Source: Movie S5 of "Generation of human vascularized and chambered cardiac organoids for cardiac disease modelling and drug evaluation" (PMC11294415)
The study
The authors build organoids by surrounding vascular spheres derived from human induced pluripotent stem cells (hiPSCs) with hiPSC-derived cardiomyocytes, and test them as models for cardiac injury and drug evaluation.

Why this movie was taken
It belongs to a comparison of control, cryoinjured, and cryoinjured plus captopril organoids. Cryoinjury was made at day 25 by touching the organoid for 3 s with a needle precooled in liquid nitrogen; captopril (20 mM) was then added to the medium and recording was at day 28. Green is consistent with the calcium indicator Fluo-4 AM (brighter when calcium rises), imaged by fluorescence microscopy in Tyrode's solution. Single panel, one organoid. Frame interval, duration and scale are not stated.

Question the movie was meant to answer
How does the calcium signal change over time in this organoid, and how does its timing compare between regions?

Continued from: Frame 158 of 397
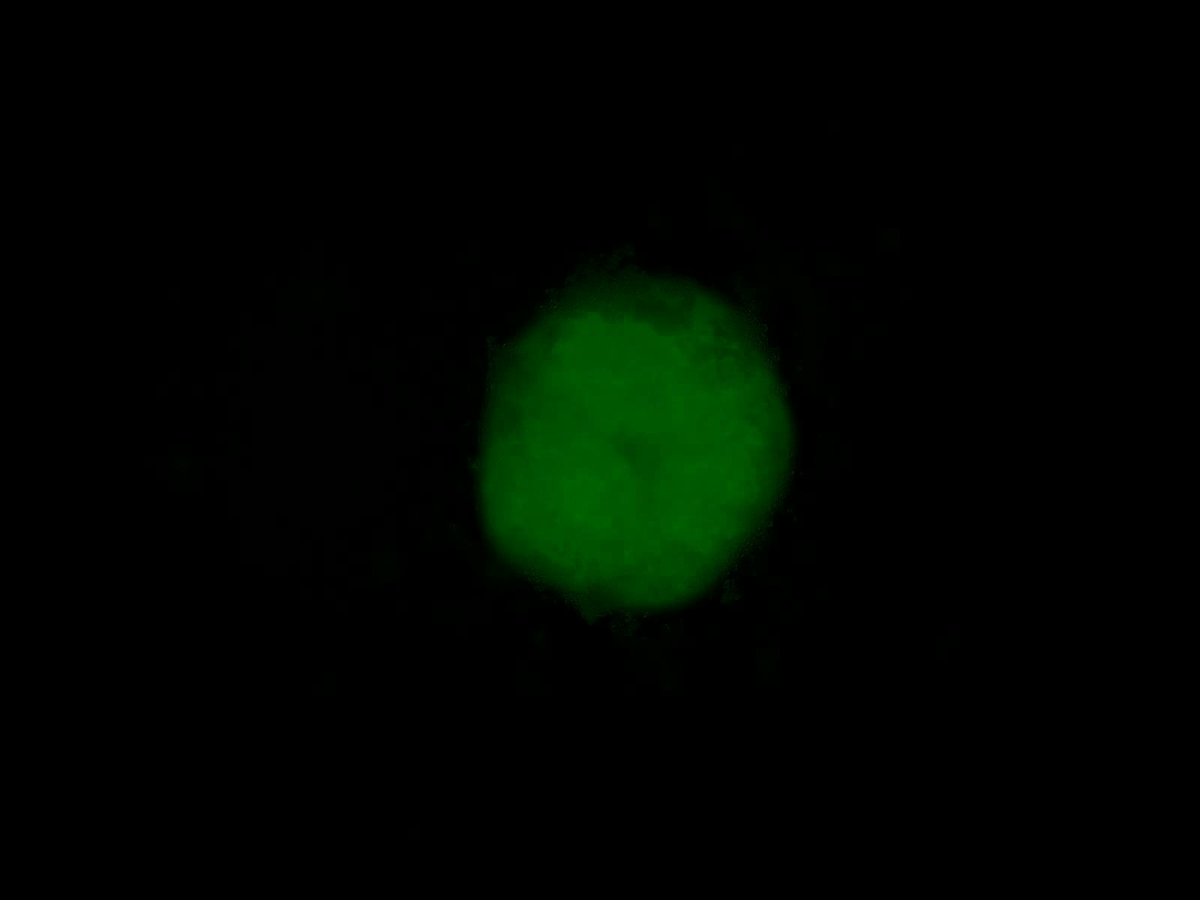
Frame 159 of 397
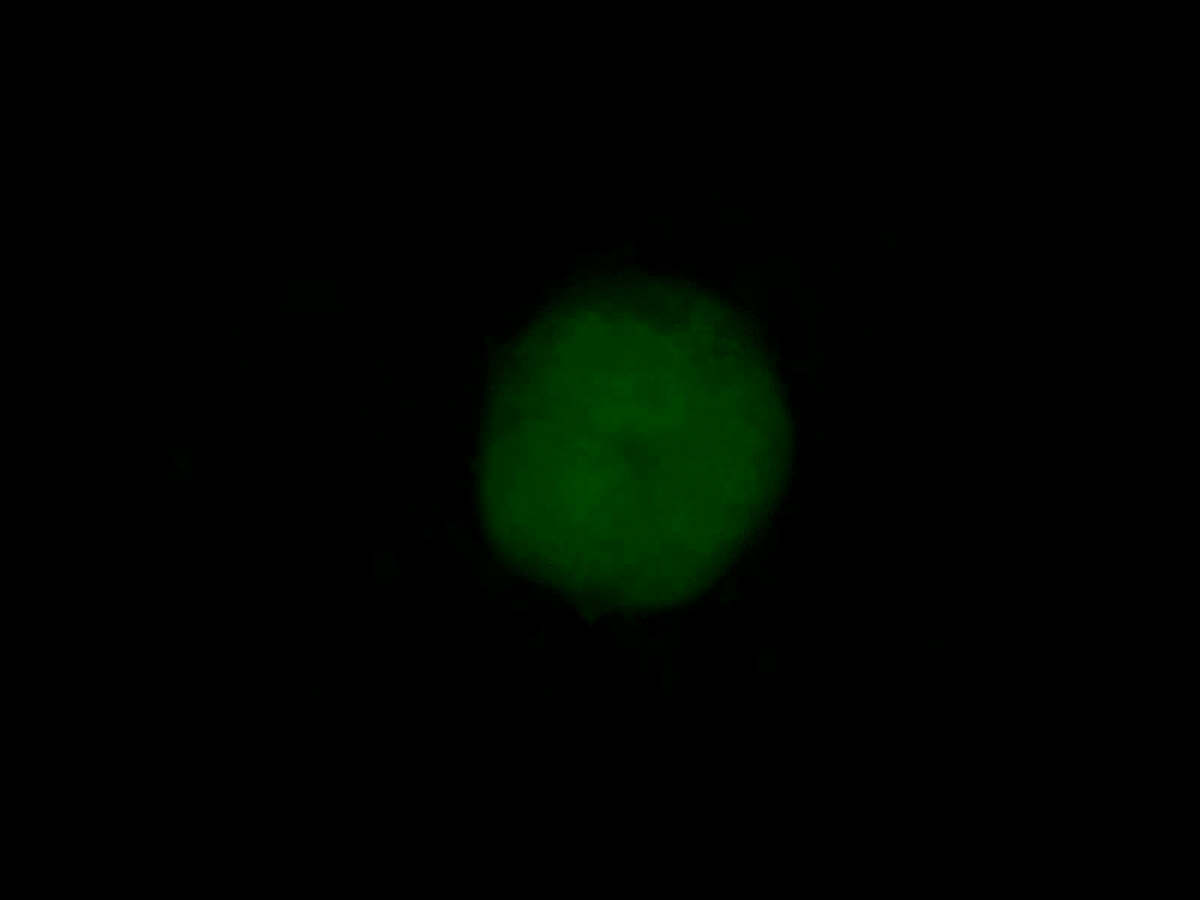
The cardiomyocytes continue calcium removal: Fluo-4 signal falls by roughly a third across the whole organoid in this one frame, far more than in either of the two preceding steps. The file again skips ahead by about two frame times here, so the loss is about 13% per frame time, only slightly faster than the step before. Once release wanes, SERCA and the exchanger work against cytosolic calcium that is still high, so a brisk and smoothly accelerating decline is expected, and no abrupt change in clearance is shown.

Opposite margins dim together, so no sector is visibly late to clear. The inner patches beside the central slit are already emerging as the tissue beyond it loses more signal, consistent with their raised baseline. The slit's dim core stays in place without widening further, while its tail blends into the fading tissue, so this step adds no support for contraction opening a fold.

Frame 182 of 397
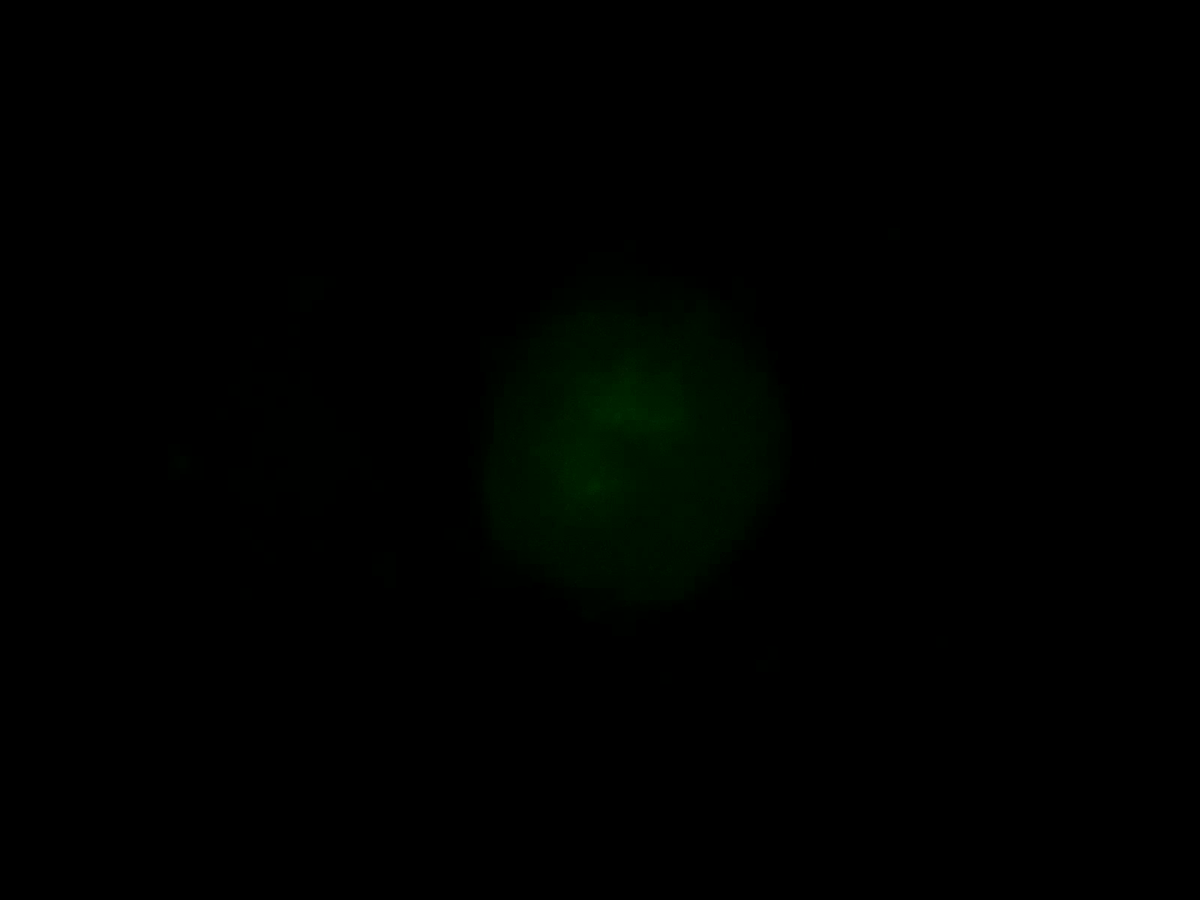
The cardiomyocytes finish emptying this release and return to diastole. Fluo-4 signal loses most of its remaining height by about frame 171, some sixteen frames after the peak, then slows to a shallow low through frames 178 to 182, as expected when SERCA and the exchanger run short of cytosolic calcium. One image is repeated across frames 159 to 161, after which the fall resumes at about 12% per frame, so clearance runs smoothly through the skip.

Opposite margins empty together. Tissue beyond the central slit again fades until it merges with the slit, while the inner patches persist. Within the lower patch, a compact brighter spot stays in place from frame 171 to 182. Its persistence argues against a calcium spark and suggests a cell or small cluster with high resting calcium or heavy dye loading.

Only about 31 frames have passed since the last onset, so the absence of another beat is still within the established intervals.

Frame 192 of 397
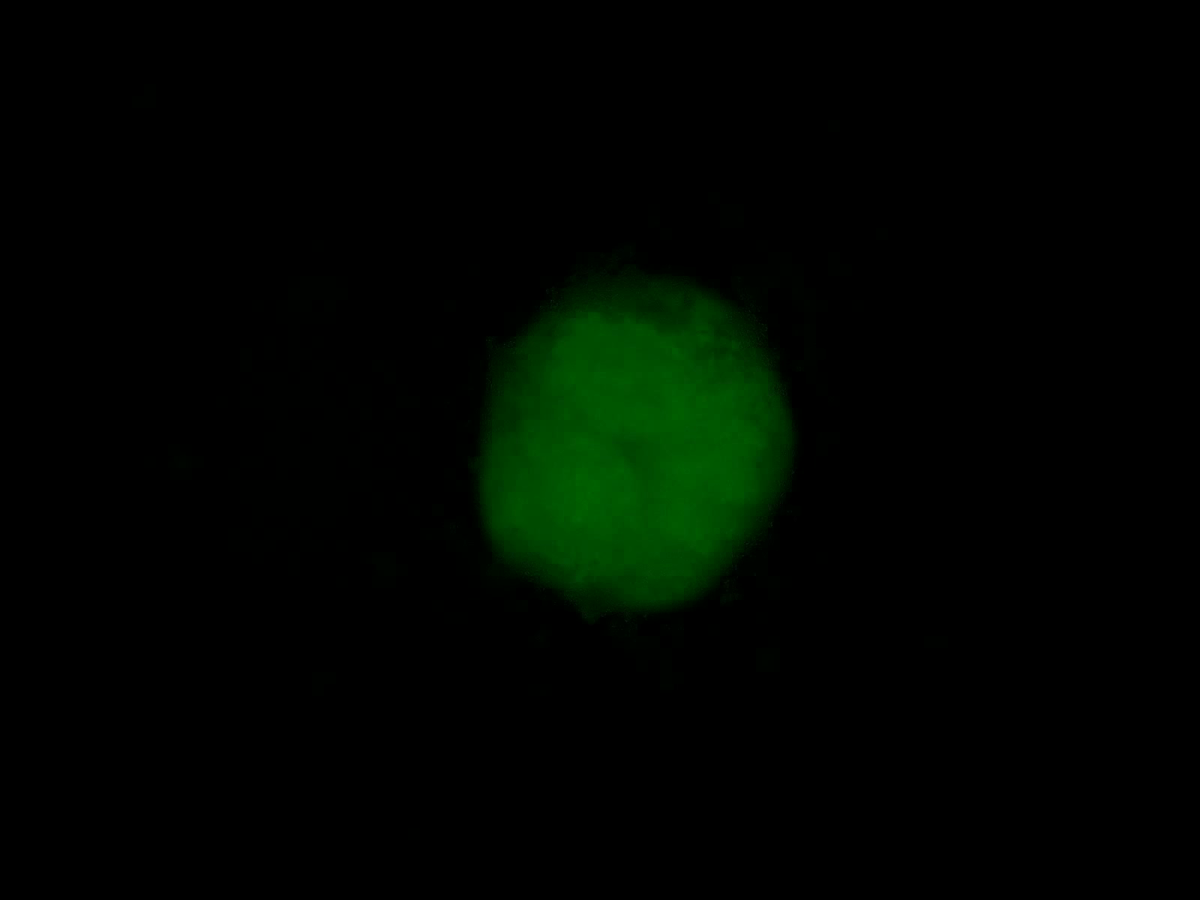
The cardiomyocytes end diastole with another organoid-wide release, and entry plus release still outpace removal in frame 192. Fluo-4 signal stays low through frame 188, is high everywhere by frame 189 and climbs further by frame 192. Frames 189 to 191 repeat one image, in the same skip-and-hold seen earlier, so neither the sudden jump nor the apparent pause is physiological, and the true onset is probably near frame 190.

The onset falls about 39 frames after the last, within the earlier range of about 35 to 43, so the pacemaking cells continue to vary modestly around an average interval. Opposite margins are both raised by frame 189, although the skip spans about three frame times and would hide a front.

The inner patches keep a slight lead at first, then blend with the tissue beyond the slit, which gains more signal. The central dim strip is broad at frame 189 and narrows by frame 192 as bordering tissue fills in. That weakens my idea that contraction opens a fold, since its width here follows neighbouring brightness.

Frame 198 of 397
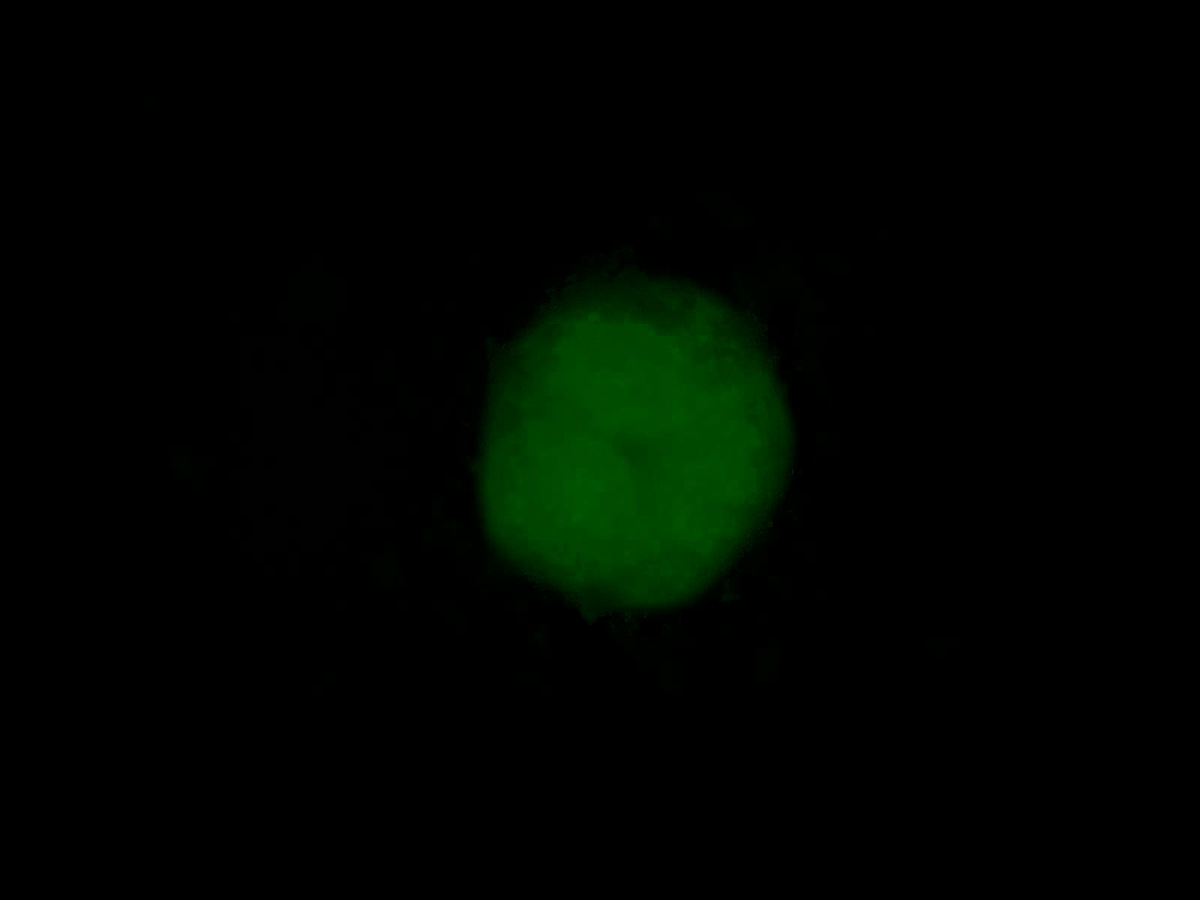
The cardiomyocytes carry this release to its peak and turn to clearing calcium. Fluo-4 signal rises through frame 193 to a crest near frame 194, barely slips in frame 195, then falls each frame to below its frame 192 level by frame 198. Allowing for the skipped frames, the rise took about four frames, and the peak comes about 38 or 39 after the last, so release timing within each beat stays similar despite variable intervals.

Clearance starts gently and speeds up as SERCA and the exchanger outpace waning release, from about 1% in the first step to some 9 to 12% per frame. That pace agrees with the per-frame rate recovered across the skips in the earlier falls.

Opposite margins crest and dim together, with no late sector resolved. The central slit is narrowest near the peak and broadens as neighbours empty. It looks slightly wider in frame 197 than in frame 192 at similar brightness, so lagging contraction remains possible, though blocky borders make this weak evidence.

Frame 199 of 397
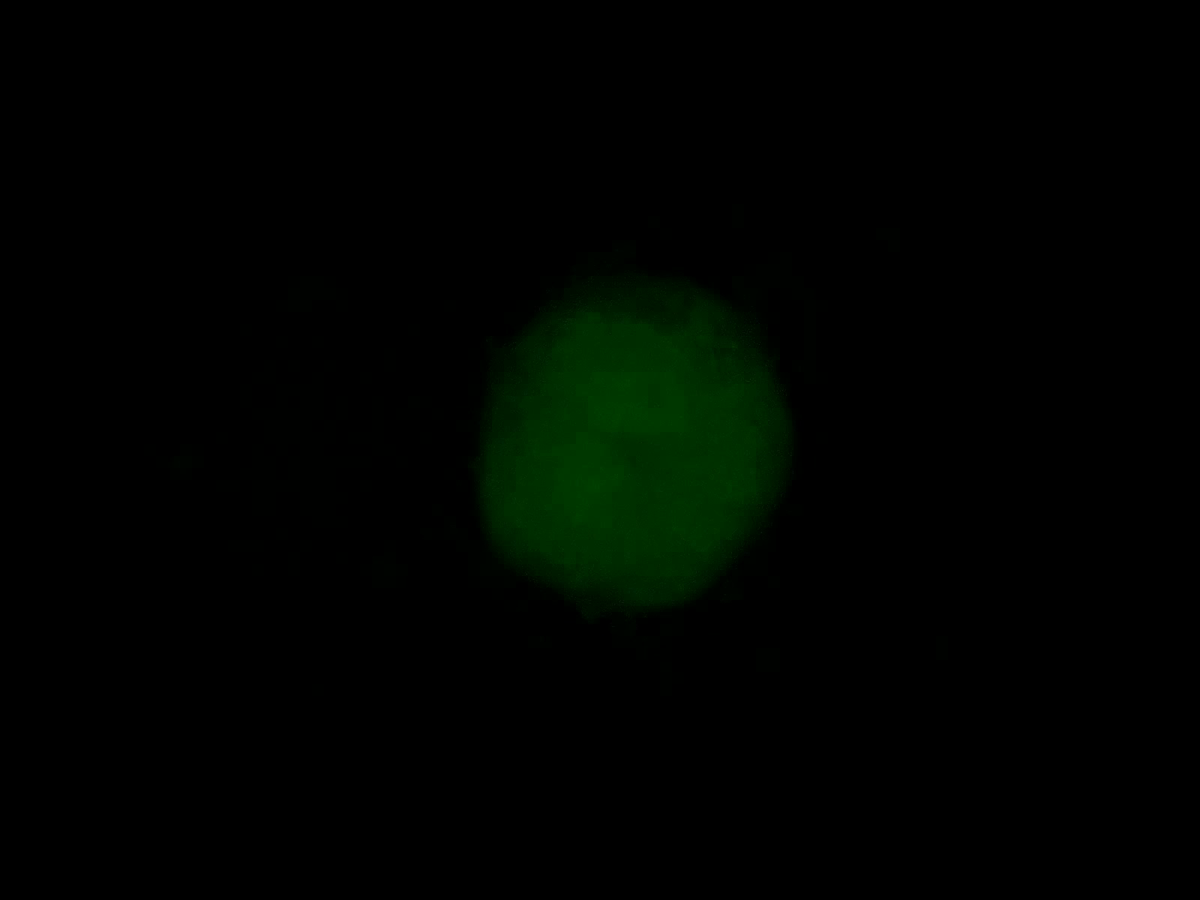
The cardiomyocytes keep clearing calcium from this release, and Fluo-4 signal drops by roughly a third across the whole organoid in this single frame. The size of the step is not physiological. Similar jumps occur at frames 69, 119, 159 and 189, up or down, whatever the phase of the beat, because the file skips ahead by about two frame times at every frame number ending in nine. The signal just before each skip is sound, and spreading this drop over three frame times gives about 13% per frame, close to the 12% just before it. Removal by SERCA and the exchanger is therefore brisk and smooth at this stage.

Opposite margins dim together, but a three-frame step says little about regional timing. The inner patches re-emerge beside the slit as the tissue beyond it empties, as in earlier beats, consistent with their raised baseline.

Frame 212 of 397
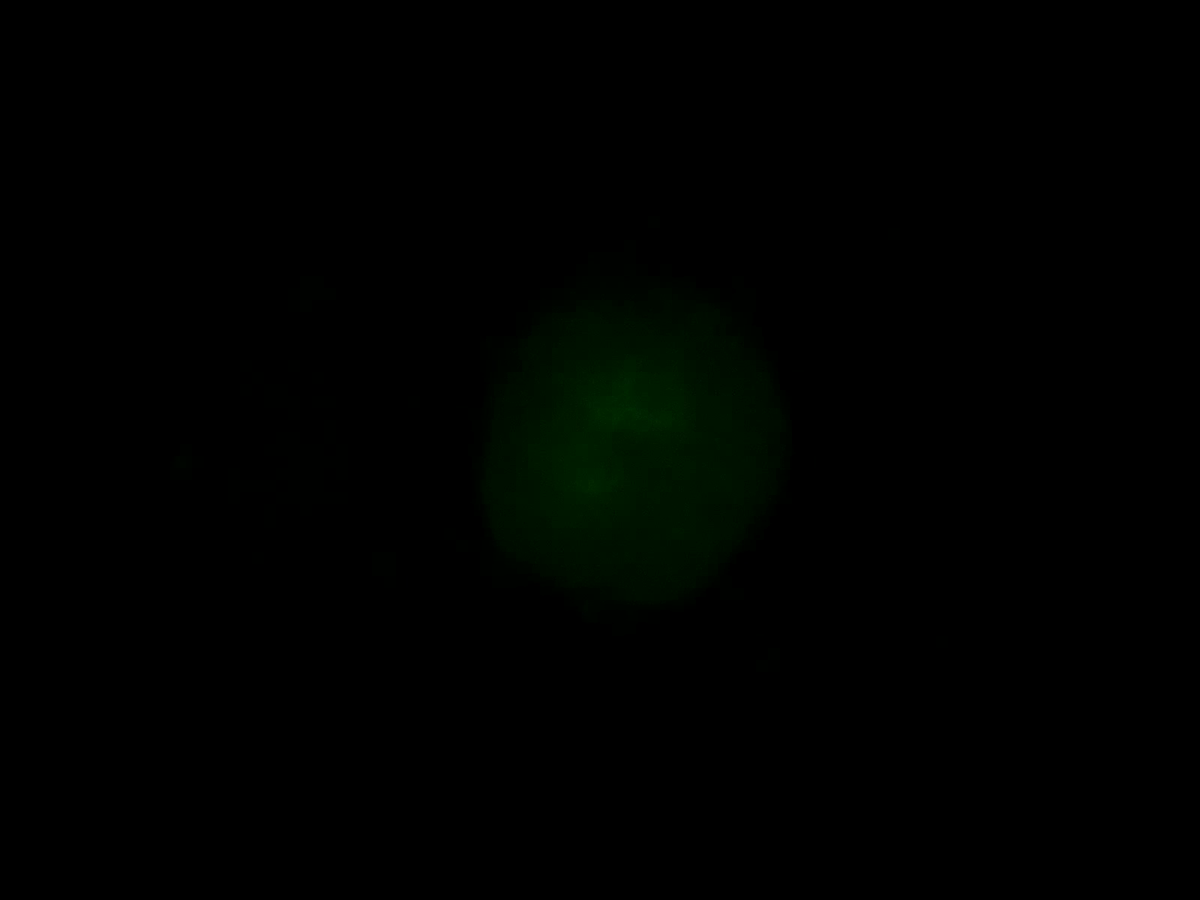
The cardiomyocytes clear most of this release and approach diastole. Fluo-4 signal barely changes from frame 199 to 201, falls quickly through frame 208, then slows to a low level around frames 210 to 212. The early hold is not a pause in removal: frame 199 jumped ahead to a later image, and the video repeats it until the real sequence catches up at frame 201. Most of the height is gone about 14 frames after the peak, close to the previous beat, so clearance by SERCA and the exchanger looks much the same.

Opposite margins empty together, and tissue beyond the central slit merges with it by frame 208. The lower inner patch fades around the same compact spot seen in the last diastole. Its return supports a fixed cell cluster with high resting calcium or heavy dye loading, while the surrounding patch cells do cycle. Only about 22 frames have passed since onset, so no new beat is due yet.

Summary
The organoid's hiPSC-derived cardiomyocytes beat spontaneously, and Fluo-4 reports each rise and fall of their cytosolic calcium. In such cells, L-type calcium entry and ryanodine-receptor release drive the transient and SERCA refills the store (PMC3069979); the sodium-calcium exchanger helps clearance and gap junctions spread excitation. Frame 1 caught a transient just past its crest. Five full transients followed by frame 212, starting near frames 35, 70, 113, 151 and 190 and peaking near 39 to 40, 74, 117, 155 to 156 and 194. Each rose in about four to five frames, lost half its height about five frames after the peak and nearly all within about 14. The file skips about two frame times at every frame number ending in nine and then repeats the image, so abrupt steps there (69, 119, 159, 189, 199) are not physiological. Five more beats follow to frame 397, with intervals over the whole file of about 34 to 43 frames (mean 39) and no steady trend. Peak signal falls only about 5% across the recording, so bleaching is small. Two inner patches have about twice the diastolic signal of their surroundings. A central slit and an edge patch are dimmer but cycle with the rest.

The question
Calcium rises and falls repeatedly throughout the organoid, with fast release, slower clearance and variable pauses (low at 62, high at 118, falling at 159, low at 212). Opposite margins and both sides of the slit rise together to within a frame, clearest in frames 36 and 113. Interpolating between frames shows a small repeatable order: tissue beyond the slit leads the margin on the far side of the inner patches by about a quarter of a frame in all ten beats. That fits rapid spread through coupled tissue, but differences in calcium kinetics or light scatter could contribute. Regions differ more in baseline and signal size than in timing. Without a frame interval or scale, rate and conduction speed cannot be measured.

In the companion movie captioned cryoinjury, one half of the organoid stays dim and barely cycles, whereas this organoid cycles nearly everywhere, like the one captioned control. That would suit preserved or recovered tissue, but with one organoid each, no before-treatment view and some doubt over labels, nothing can be attributed to captopril.

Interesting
First, the inner patches have a raised baseline but an ordinary absolute rise, so their relative rise is about half that of other tissue; a compact spot persists at frames 62, 182 and 212. Non-beating vascular cells, raised resting calcium, heavy dye loading or thicker tissue could explain this. The pattern is clear, its cause uncertain. Ratiometric calcium imaging, then confocal staining for troponin and CD31, would help.

Second, beat intervals vary by about 7% while transient shape stays similar, and the whole organoid waits together. The control movie varies by about as much, so this irregularity is not evidence of injury or drug action; beat-rate variability is known in hiPSC cardiomyocytes (PMC6773847). A focus reaching threshold after variable delays is likely, perhaps beyond the slit, where the rise comes earliest. Faster recordings, voltage dye, pacing and block of pacemaker current or exchanger would test it.

Third, the central slit is only about 13% dimmer than its flanks at the peak and rises with them, suggesting a fold, gap or thin strip, though a narrow scar lit by scattered light is possible. It looks slightly wider during the fall than during the rise at similar brightness; contraction or encoding could cause this, and I am unsure. Brightfield or confocal imaging with a contraction blocker, plus viability and fibrosis stains, would distinguish these.

